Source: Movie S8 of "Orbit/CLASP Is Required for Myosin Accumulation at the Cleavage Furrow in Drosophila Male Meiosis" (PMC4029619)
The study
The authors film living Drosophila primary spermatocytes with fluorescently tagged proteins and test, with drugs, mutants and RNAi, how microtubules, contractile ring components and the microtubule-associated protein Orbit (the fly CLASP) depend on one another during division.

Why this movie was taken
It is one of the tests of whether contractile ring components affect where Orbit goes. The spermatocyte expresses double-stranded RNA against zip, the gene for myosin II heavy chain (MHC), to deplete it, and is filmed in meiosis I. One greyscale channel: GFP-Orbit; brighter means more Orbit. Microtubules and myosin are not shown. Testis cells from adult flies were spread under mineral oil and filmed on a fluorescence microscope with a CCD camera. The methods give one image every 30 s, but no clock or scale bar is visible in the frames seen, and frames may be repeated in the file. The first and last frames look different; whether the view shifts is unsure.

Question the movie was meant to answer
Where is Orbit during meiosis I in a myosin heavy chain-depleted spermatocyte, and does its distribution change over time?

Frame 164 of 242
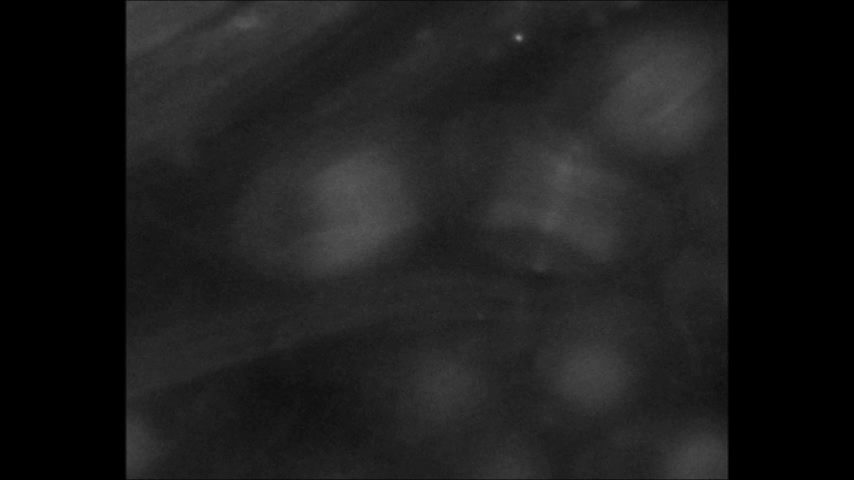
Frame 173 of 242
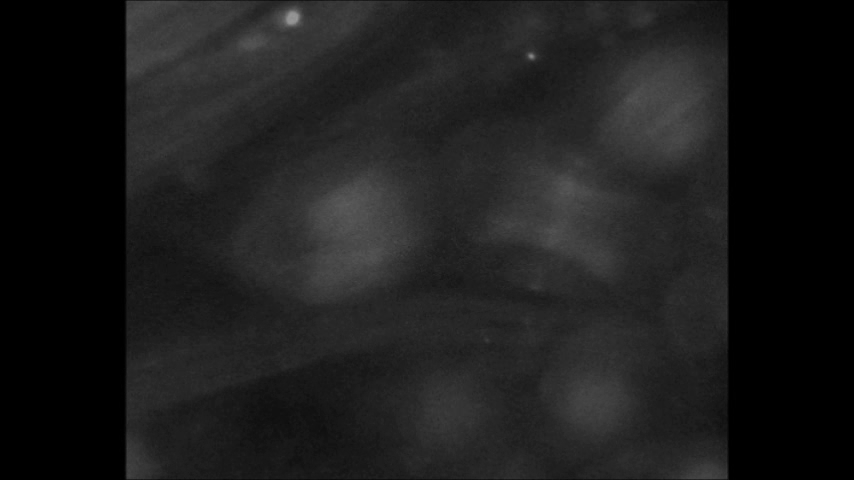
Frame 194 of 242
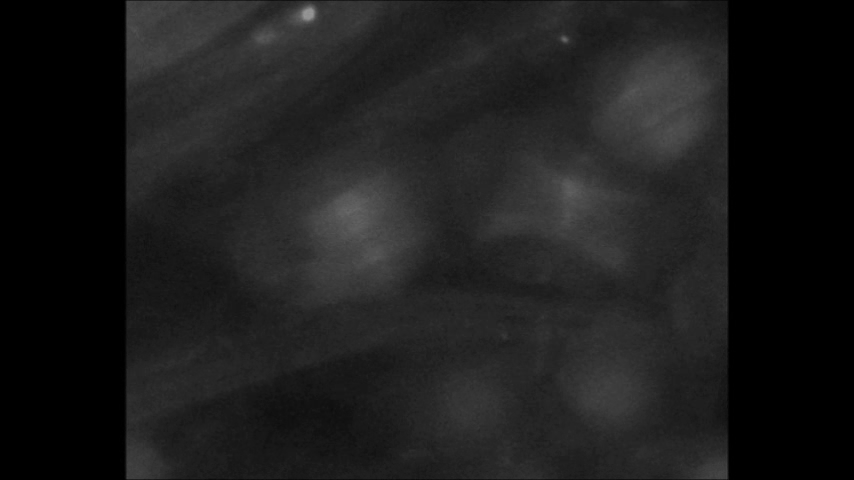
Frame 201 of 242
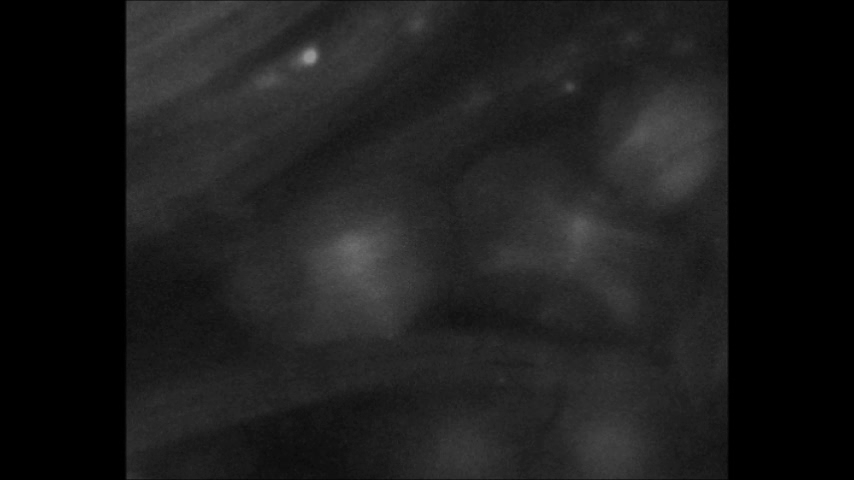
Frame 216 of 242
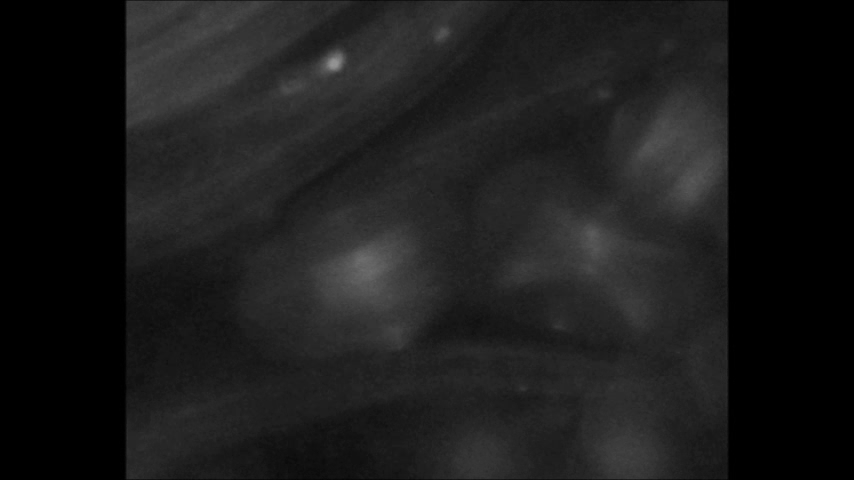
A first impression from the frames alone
The interior midzone compacts while the peripheral Orbit foci stay apart. Seen: the patches on the interior tracks draw together at mid-length and the lower track arches inward. The width across them falls by about 40% between 173 and 207 (earlier notes), then holds. The Orbit foci beyond either side keep their spacing within a few per cent. Known: interior and peripheral microtubule sets normally coalesce as the fly spermatocyte furrow starts to ingress. Inference: gathering of the interior set may be driven by midzone crosslinkers or sliding motors, with ring contraction needed only to bring in the peripheral set. That would split central spindle compaction into two separable steps. Tilt alone should foreshorten the foci spacing as well as the interior width if both lie in one line, which argues against a simple tilt. Uneven pressure is still possible, and myosin depletion is not verified.

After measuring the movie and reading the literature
Spindle middle narrows while cell waist stays wide
In two fly sperm-forming cells treated to lack the motor myosin II, the signal inside the spindle narrows at the middle, and in the one where both spots marking the would-be cleavage ring can be followed they do not close in; what causes this, and whether myosin was really gone, was not tested.

The decisive tests are missing: the zip RNAi movie has no tubulin or membrane marker, no z-stack and no proof that myosin was lost. One available test, a pebble-depleted cell with tubulin and myosin marked (Movie S5), did not repeat the effect: its bundles bend to one side and it partly furrows before regressing.

In normal fly spermatocytes the inner and peripheral bundles are drawn together as the furrow closes, and the paper says the furrow compresses both. In Movie S8 the inner set narrows in 2 of 2 measured cells. In the right cell the width falls 28% and the two bright patches come about 40% closer, while the flanking foci stay 121-132 pixels apart. The left cell narrows about 40%, but shows only one focus, so spacing is scorable in 1 of 1 cell. The first reader's 40% fits patch separation, not full width.

Several results weaken this. Second-moment width hardly changes. Both cells narrow over the same few images, so a shared focus or pressure change is possible. The movement is one-sided. Constant spacing does not exclude a roll, since an edge-on ring keeps its diameter. In favour of real shape change, the lower bundle moves in at mid-length while its end holds, although the bend grows clearly only after frame 206.

Movie S11, another pebble RNAi cell, agrees: the inner width falls from 64 to 43 pixels with foci 103-110 apart, the lower focus being faint. Fig S3B, also pebble RNAi, shows tracks that arch together and an inner spindle that is later lost, which fits bending as well as gathering. So pebble RNAi is mixed. The spacing measure itself works: in control S6 the myosin foci close from 99 to 25 pixels.

Seen: gathering of Orbit inside the spindle without closure of the foci, in one fully scorable zip RNAi cell and one pebble RNAi cell. Untested: that the tracks are interior microtubules, that myosin is absent, and that crosslinkers or motors supply the force. Bending by outside pressure is about as likely a cause.

The paper prints the evidence without comment: the 62-minute panel of Fig 6B and Fig 7F. It reports only foci, and a failure to form a single band. The nearest other paper I opened, a review, says spermatocytes mutant for the myosin light chain have defective central spindles. What is left as new is a modest uncoupling of interior gathering from foci spacing; the primary papers behind the review were not read.

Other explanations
1. Bending of long bundles by outside pressure, pole movement or swelling nuclei (35%, can coexist with the kept geometry). For: one-sided arches in S8 and S11; bundles buckle to one side before any furrow in S5 and arch in Fig S3B. Against: Orbit also gathers into one spot in both S8 cells. Orbit alone cannot separate it.
2. Roll about the spindle axis or a focus change (25%). For: widefield, axis turns 16 to 25 degrees, both cells change together, lower focus dims at 189-206. Constant foci spacing does not exclude it, because an edge-on ring keeps its diameter. Against: track ends stay while the middle moves; narrowing begins before the frame-198 change.
3. Residual ring contraction, one-sided or out of plane (20%). For: knockdown unverified; a dent near the upper focus late on; the S5 pebble cell does partly furrow. Against: the lower focus is left behind by a widening gap.
4. Orbit turnover without movement (10%). For: lower patch fades as upper brightens, total conserved. Against: the lower edge moves.

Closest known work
PMC4029619 (source, opened): prints the stills (6B, 7F) but credits compaction to the furrow. PMC8870657 (review, opened at passages): nearest other paper. Same: interior and peripheral microtubules of this cell coalesce when ingression starts. Differs: it reports defective central spindles and no ring in spermatocytes mutant for the myosin light chain, profilin or formin. Left as new: interior gathering measured apart from foci spacing in zip RNAi. PMC6616649 (abstract only): PRC1 and KIF4A bundle midzones in vitro with no ring. PMC1894651 (abstract only): Feo/Klp3A recruits Polo; no compaction test. Inoue 2004 and Giansanti 1998 not read.

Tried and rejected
Labelling all local maxima: unreadable. Second-moment width: insensitive because of a dim tail. Edge detection at 232 and 242: discarded. Treating repeated file frames as independent: rejected. 'Constant foci spacing excludes tilt': rejected on geometry. S10 (no foci) and S9 (furrows) as tests: rejected. S6 red peaks before frame 120: not used. S5 as a repeat: rejected. The general claim that pebble-depleted cells compact without any furrow: dropped after S5.

